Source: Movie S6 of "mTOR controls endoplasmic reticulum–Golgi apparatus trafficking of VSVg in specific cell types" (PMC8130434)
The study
The authors test whether the kinase mTOR influences movement of a model cargo through the early secretory pathway (endoplasmic reticulum, ER, and Golgi apparatus) in several cell types, using the RUSH assay.

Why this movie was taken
It is the drug-treated example, paired with an untreated control movie. Live PC12 cells (from an adrenal pheochromocytoma) express VSVg cargo fused to EGFP and a streptavidin-binding peptide, held on a streptavidin-tagged ER anchor until biotin frees it. INK128 (300 nM), which inhibits mTORC1 and mTORC2, was given 30 min before imaging; biotin was added at 0 min. Grey signal is VSVg-EGFP. Spinning-disc maximum projections, single panel, 100x objective, 37 °C. No scale bar; no organelle marker.

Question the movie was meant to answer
How do the distribution and brightness of the cargo signal change over time after biotin in an INK128-treated cell?

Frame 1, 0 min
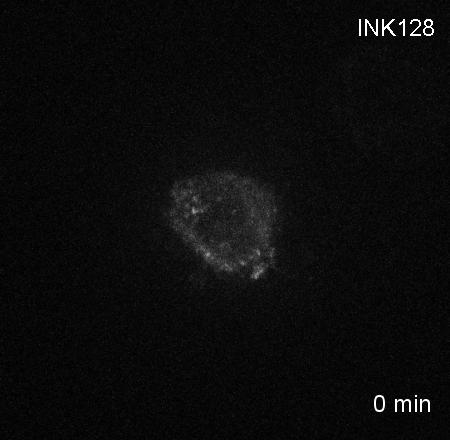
This cell, probably a PC12 cell, is holding a secretory cargo at the start of its route. VSVg, a viral membrane glycoprotein, folds in the ER; its streptavidin-binding peptide grips the streptavidin-tagged anchor there, so it cannot leave. Biotin takes over the streptavidin sites and frees the cargo as a near-synchronous wave. In other RUSH work, freed cargo enters COPII carriers at ER exit sites, gathers in a Golgi near the nucleus within roughly 10 to 20 minutes, then moves to the plasma membrane. mTOR, in its two complexes, is best known for matching growth and protein synthesis to nutrients; with both inhibited by INK128 for 30 minutes, the test is whether this early traffic changes pace.

At 0 min the cargo is still spread through a faint, grainy cytoplasmic rim around a dimmer centre, most likely the nucleus, as expected for ER retention in a small round cell with little cytoplasm. A few brighter spots lie along one edge and beside the nucleus. They could be dense ER, exit sites, or cargo that leaked past the hook; without an organelle marker I can't say which. No single compact Golgi-like mass stands out yet, so this is the baseline for judging release.

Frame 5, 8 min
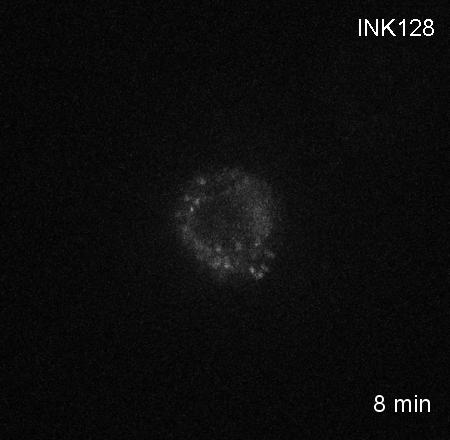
The cargo has probably been unhooked by now, but it has not yet visibly changed place. At 8 min VSVg-EGFP is no more punctate than at 0 min: spots persist along one edge of the rim, on one side of the nucleus and in the bright cluster at the cell edge, in about the number and brightness present before release. In COS-7 cells, hooked RUSH cargo already sits in COPII-marked exit sites before biotin (PMC7390636), so the persistent spots may be such sites waiting to export, though leaked cargo is also possible.

A hazy signal fills the rest of the rim, most evenly along the side with few spots, so most of the cargo is probably still in the ER. The cell rounds slightly, and neither a compact juxtanuclear mass nor any brightening appears. Biotin has to enter the cell and displace the cargo before COPII machinery can concentrate it, so a lag of several minutes is expected. The probable untreated partner cell is also still diffuse at 8 min, so this lag is no sign of a delay caused by INK128.

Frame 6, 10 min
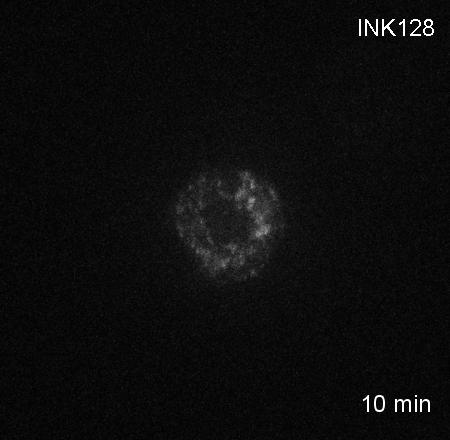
The cargo is probably starting to collect in larger membranes beside the nucleus, as ER-Golgi intermediates or the first Golgi elements fill. The side of the rim that was hazy and nearly free of spots at 8 min now carries a broken band of VSVg-EGFP clumps along the nuclear edge, the brightest signal in the cell. Freed cargo leaving the ER through many exit sites would do this as carriers fuse and move inward along microtubules toward a Golgi that is often a ribbon curving around one side of the nucleus.

The change is abrupt for two minutes, and the bright cluster at the cell edge has dwindled to a faint spot, so I no longer treat it as a fixed landmark. The cell may have turned or shifted in focus, bringing already loaded membranes into view. Spots and haze remain around the rest of the rim, so export looks incomplete. If these clumps persist and merge, Golgi arrival is the better reading.

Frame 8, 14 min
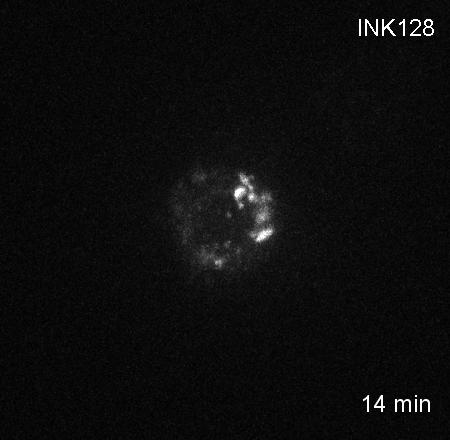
More of the visible cargo now appears to be moving out of the ER into a few larger membranes on one side of the nucleus, most likely the Golgi filling. The clumps seen at 10 min have persisted: by 12 min they sharpen into a short arc, a neighbouring spot and a rod, and by 14 min the arc and rod are thicker and much brighter, with dimmer clumps between them. Meanwhile, VSVg-EGFP fades modestly from the opposite rim. Gain here with loss there fits carriers delivering ER cargo to a common destination, and makes a focus shift alone less likely as the explanation for the 10 min band.

The clumps have not fully merged, so this may be a ribbon seen in pieces or separate stacks still joined by intermediates. Spots far from the cluster, on the rim, are probably exit sites or cargo in transit. INK128 treatment therefore doesn't block ER exit or this gathering. Nor does it delay them in this comparison: the probable untreated partner cell still holds a diffuse rim at 14 min. That is worth noting because prolonged rapamycin slows secretion in HeLa cells, and active ULK1, which mTORC1 normally restrains, can hold VSVG at exit sites (PMC5424413). One cell of each kind cannot show that the drug speeds export.

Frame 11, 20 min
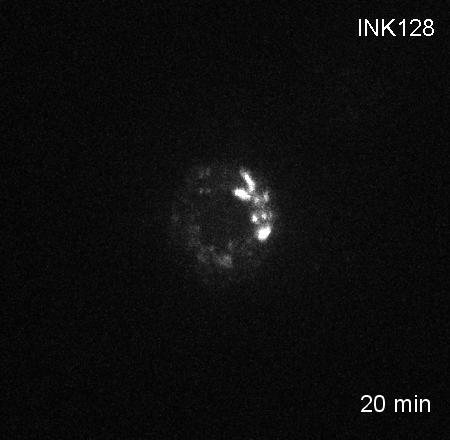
The Golgi is probably still filling, and its membranes are now well enough loaded to stand out as distinct elements. The ragged clumps of 14 min tidy up quickly: by 16 min the arc and its neighbour look like one bent body, and by 18 min they are two rods meeting at one end, a form that holds at 20 min. Rods like these would fit Golgi stacks seen edge-on, with cargo spreading through their cisternae as incoming carriers fuse, although their centres reach the top of the display range, so their apparent smoothness and even filling cannot be trusted. The third rod brightens and shortens into a compact body, perhaps partly by tilting.

Smaller VSVg-EGFP spots link the rods around one side of the nucleus, so a ribbon seen in pieces now looks more likely than scattered intermediates, though separate stacks remain possible. The far rim dims by a further 15 to 20% between 14 and 20 min but retains faint patches, probably late-leaving ER cargo. The contrast between the two sides is greatest so far at 20 min, when the probable untreated partner cell is only beginning to show clumps. No outline of the cell surface has appeared, so Golgi-to-surface delivery is not yet evident.

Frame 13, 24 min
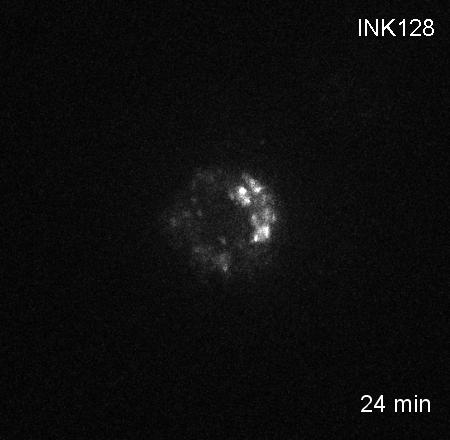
The cargo appears to have passed its tightest concentration in the Golgi and is now spreading through more of its membranes, perhaps with the first carriers leaving. By 22 min the outer rod has dimmed, the inner one has become a rounded body and the compact body has turned broader and grainier. By 24 min the inner body has split into two or more clumps, and all three elements are dimmer and ragged. Meanwhile the gaps along that side of the nucleus hold a hazier VSVg-EGFP signal, so much of the change is probably redistribution into neighbouring cisternae or trans-Golgi tubules and vesicles.

The signal of the whole cell falls only about 2% between 20 and 24 min, and that of the whole Golgi region about 5%, so bleaching or large-scale export explains little of the change in the bright elements. Tilting stacks could still turn edge-on rods into broader, dimmer patches. The far rim still carries faint, shifting patches, either remaining ER cargo or carriers in transit; the signal cannot separate them. With no cell-surface outline yet, export from the Golgi remains a guess.

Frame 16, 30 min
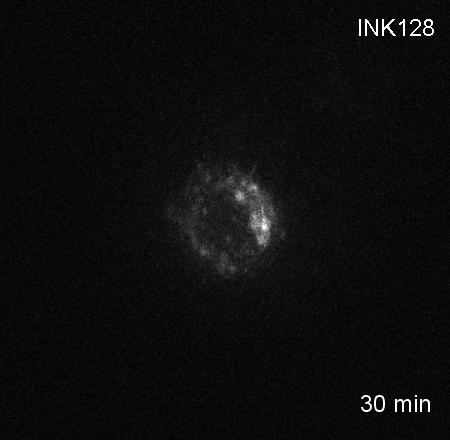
The Golgi now appears to be losing cargo, with some probably leaving in carriers. By 26 min the separate elements join into a continuous crescent along one side of the nucleus, which favours a connected ribbon over separate stacks. At 28 min a short tail projects from one end, possibly a tubule drawn out of the trans-Golgi, where carriers form, though it is gone by 30 min. The sharpest change comes in those last two minutes: the half of the crescent away from the tail loses about a fifth of its VSVg-EGFP signal, while the tail half loses only about 5%.

The opposite rim becomes more even at 30 min but no brighter, so it does not visibly receive what the crescent loses in those two minutes; since 20 min it has gained only about 10%. Outward traffic remains likely over the longer span, but so uneven a drop could also come from a turn of the cell or a local rearrangement of the ribbon. Uniform bleaching would not dim one half alone. A faint spike at the cell edge may be a surface protrusion carrying VSVg, but the rim is still grainy rather than a crisp outline, so plasma membrane delivery remains tentative. INK128 treatment has evidently not trapped all the cargo in a compact Golgi.

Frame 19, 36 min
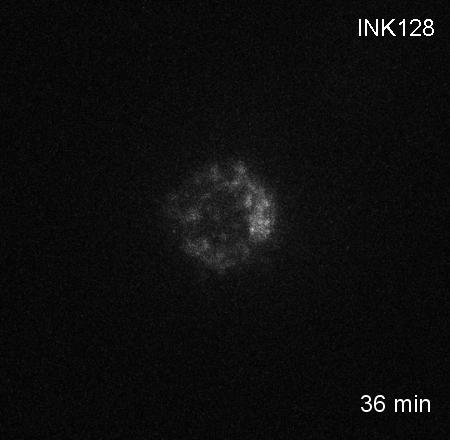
The Golgi is probably still losing cargo, and what remains is spreading through its membranes rather than sitting in a few intensely loaded ones. The crescent keeps two or three bright foci at 32 min, blurs into a broader, more even band at 34 min, and by 36 min is a grainy patch on the same side of the nucleus with its brightest peaks gone. Peak VSVg-EGFP brightness falls by about 40% between 30 and 36 min, but the signal of the whole cell by only about 6%, so dispersal explains more of the change than bleaching or loss from the cell.

VSVg-EGFP on the opposite rim stays faint but rises by about a tenth, and by 36 min it gathers into separate clumps. These could be post-Golgi carriers, endosomes, folds of cell surface or remaining ER cargo. A pointed extension at the cell edge at 34 min, near the 30 min spike, modestly supports a cargo-bearing protrusion. Still, no continuous outline has formed and the nuclear area stays dim, so surface delivery remains unproven. The Golgi is emptying gradually and incompletely in this treated cell. In the probable untreated partner, a central mass and many bright bodies are still intense at 36 min, so the treated cell shows no sign of holding cargo in the Golgi unusually long.

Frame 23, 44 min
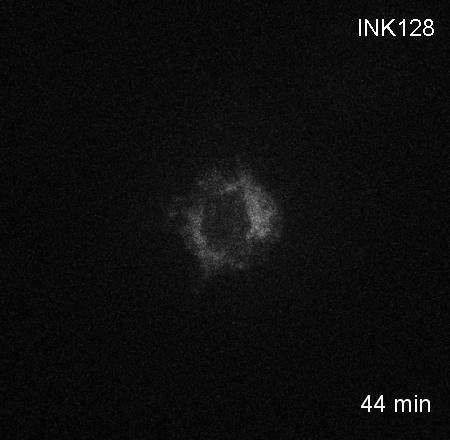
The cargo is now distributed around most of the nucleus, while the Golgi region holds on to a shrinking excess. The grainy Golgi patch keeps its place but loses its remaining bright points, becoming a smoother, dimmer band by 44 min; this slow decline fits continued export, with bleaching as a possible contributor. On the opposite side, the separate clumps give way to a more continuous VSVg-EGFP band that follows the nuclear edge by 42 min and is clearest at 44 min.

Because that band hugs the nucleus rather than the cell edge, it makes surface folds a weaker explanation for the 36 min clumps. It could be extended Golgi membranes, endosomes, or cargo still in or returned to perinuclear ER; a turn of the cell may also have revealed it. Faint points project from the cell edge, one more distinct at 44 min, probably protrusions carrying some cargo. Without a continuous surface outline, most of the visible cargo still appears to be intracellular.

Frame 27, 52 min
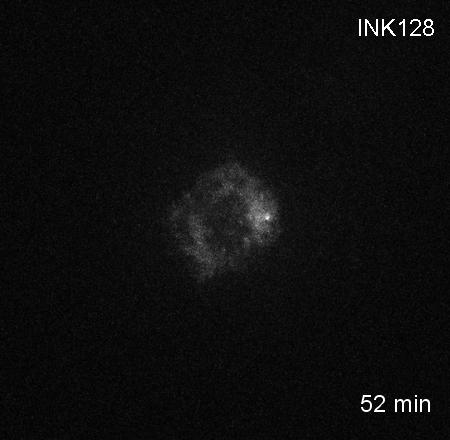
The cell has largely stopped losing cargo from the Golgi region, which now draws in around a new, small bright compartment on its outer side. This VSVg-EGFP spot appears at 46 min, is brightest and most compact at 48 min, dims at 50 min and partly recovers at 52 min. It stays in nearly the same place, whereas post-Golgi carriers usually travel within seconds, so a trans-Golgi subdomain or an endosome holding cargo seems more likely. mTOR inhibition can induce autophagy, so a degradative compartment is possible, but nothing here identifies one. Bright, lasting bodies also form in the probable untreated partner cell, so such a compartment need not be a drug effect.

Around it, the Golgi band remains the richest site and holds its brightness, but its bright part shortens by roughly a fifth from 44 to 52 min, becoming a patch more than a crescent. Cargo may be consolidating there, or the ribbon may have turned. The opposite band, crisp along the nucleus at 44 min, broadens toward the cell edge, so its peak dims although its overall signal does not. The nuclear area stands out less by 52 min; in a maximum projection, cargo on the surface above and below the nucleus would do this, as would a turn of the cell or cargo in more scattered membranes. Without a continuous outline, surface delivery is still only suggested.

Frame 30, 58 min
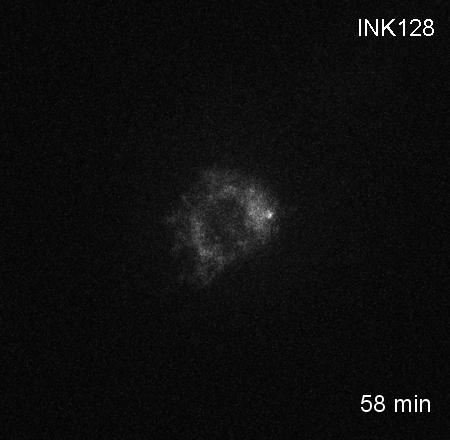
The cargo distribution is now nearly steady, with the Golgi region keeping a modest excess and the rest of VSVg-EGFP in dim membranes around the nucleus. The small bright compartment persists in every frame at the outer margin of the Golgi region, hardly moving and no nearer the cell edge. Having lasted 12 minutes, it is more likely a stable endosome, lysosome-related body or trans-Golgi subdomain than a carrier in transit.

The band on the opposite side sharpens again along the nuclear edge from 54 min, which makes the nucleus easier to pick out and suggests that part of the 52 min blurring was a turn of the cell or a focus change. The signal over the nuclear area does not fall back, however, but rises slightly to 58 min, so some cargo above or below the nucleus remains possible. Beyond the band, a faint lobe of cytoplasm extends by 56 to 58 min, probably a change in cell shape.

Overall, in this treated cell cargo gathered from 10 min, concentrated in a probable Golgi by about 14 to 20 minutes, then dispersed, with surface delivery unproven. Whole-cell signal at 58 min is close to that at 0 min, so most cargo seems to have been redistributed, without large net loss. The probable untreated partner gathers its cargo about 8 to 10 minutes later and still holds bright clumps at 58 min; that argues against a block by INK128 here, but two cells cannot establish a faster pace.

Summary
This probable PC12 cell moves a synchronised wave of membrane cargo through its early secretory pathway after treatment with an mTOR inhibitor. At 0 min VSVg-EGFP sits in a faint, grainy rim around the nucleus, as expected while streptavidin hooks hold it in the ER. Biotin breaks that grip, and COPII machinery is known to export freed cargo toward the Golgi. Here the rim hardly changes through 8 min, then cargo forms clumps on one side of the nucleus at 10 min. By 14 min those clumps are bright and the opposite rim has begun to dim, so the Golgi is probably filling. Its elements look like distinct rods at 18 to 20 min, then loosen from 22 to 24 min and join into a crescent at 26 min. From 30 to 44 min the crescent fades while cargo slowly builds up around the rest of the nucleus, probably through some Golgi exit, with cell turning as a possible contributor. From 44 min the distribution is nearly steady: a modest Golgi-side excess, drawn in around one small bright compartment, remains at 58 min.

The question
The movie answers the descriptive question fairly clearly for this one cell. Cargo goes from a dim, dispersed rim (0 to 8 min) to a few bright juxtanuclear membranes (14 to 20 min), then to a dimmer crescent (26 to 30 min) and a faint, nearly perinuclear ring (44 to 58 min). Peak brightness rises sharply, beyond the display range from 14 to 28 min, and later falls, apart from the late spot. Projected whole-cell signal rises by about a fifth to 20 min, falls to about a tenth below its starting value at 42 min, and ends close to where it began. Concentrating cargo raises the signal in a maximum projection and dispersing it lowers it, so redistribution can explain much of this without large net bleaching or loss. Without markers, Golgi arrival is inferred, and no continuous surface outline shows delivery to the plasma membrane.

INK128 treatment does not prevent ER exit or concentration here. A paired movie labelled "Untreated", with the same frame count, clock and round cell type, is probably the control, although its listed caption names other cells. Its cargo stays diffuse until about 16 min, forms clumps at 18 to 20 min and is still concentrated in bright bodies at 58 min. The treated cell therefore gathers and disperses its cargo earlier, which gives no support to a drug-induced delay. Prolonged rapamycin reduces secretion in HeLa cells, and starvation-induced autophagy or excess ULK1 can hold VSVG at exit sites (PMC5424413), so a delay would have been plausible. One cell of each kind, with uncertain release times, cannot show acceleration; many cells are needed.

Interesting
A small, bright compartment appears beside the Golgi region at 46 min and persists to 58 min, almost without moving. It could be an endosome, a lysosome-related or autophagic body, or a trans-Golgi subdomain. I am confident it persists but not of its identity; Rab5, LAMP1, LC3 and TGN46 markers would help. The probable untreated cell makes many bright lasting bodies, so it need not reflect mTOR inhibition.

A cargo band follows the nuclear edge opposite the Golgi by 42 to 44 min, after that side had faded to 20 min and slowly regained signal. It might be cargo returned to or left in the ER, or Golgi or endosomal membranes brought into view by turning. Confidence is low; an ER marker, a Golgi marker and volumetric imaging with a nuclear stain would separate these.

The probable Golgi fills as separate rods and clumps before joining into a crescent at 26 min. Cargo could be reaching one ribbon unevenly, or stacks could be linking. I am moderately sure of the pattern; a constitutive Golgi marker with photobleaching recovery would test continuity.

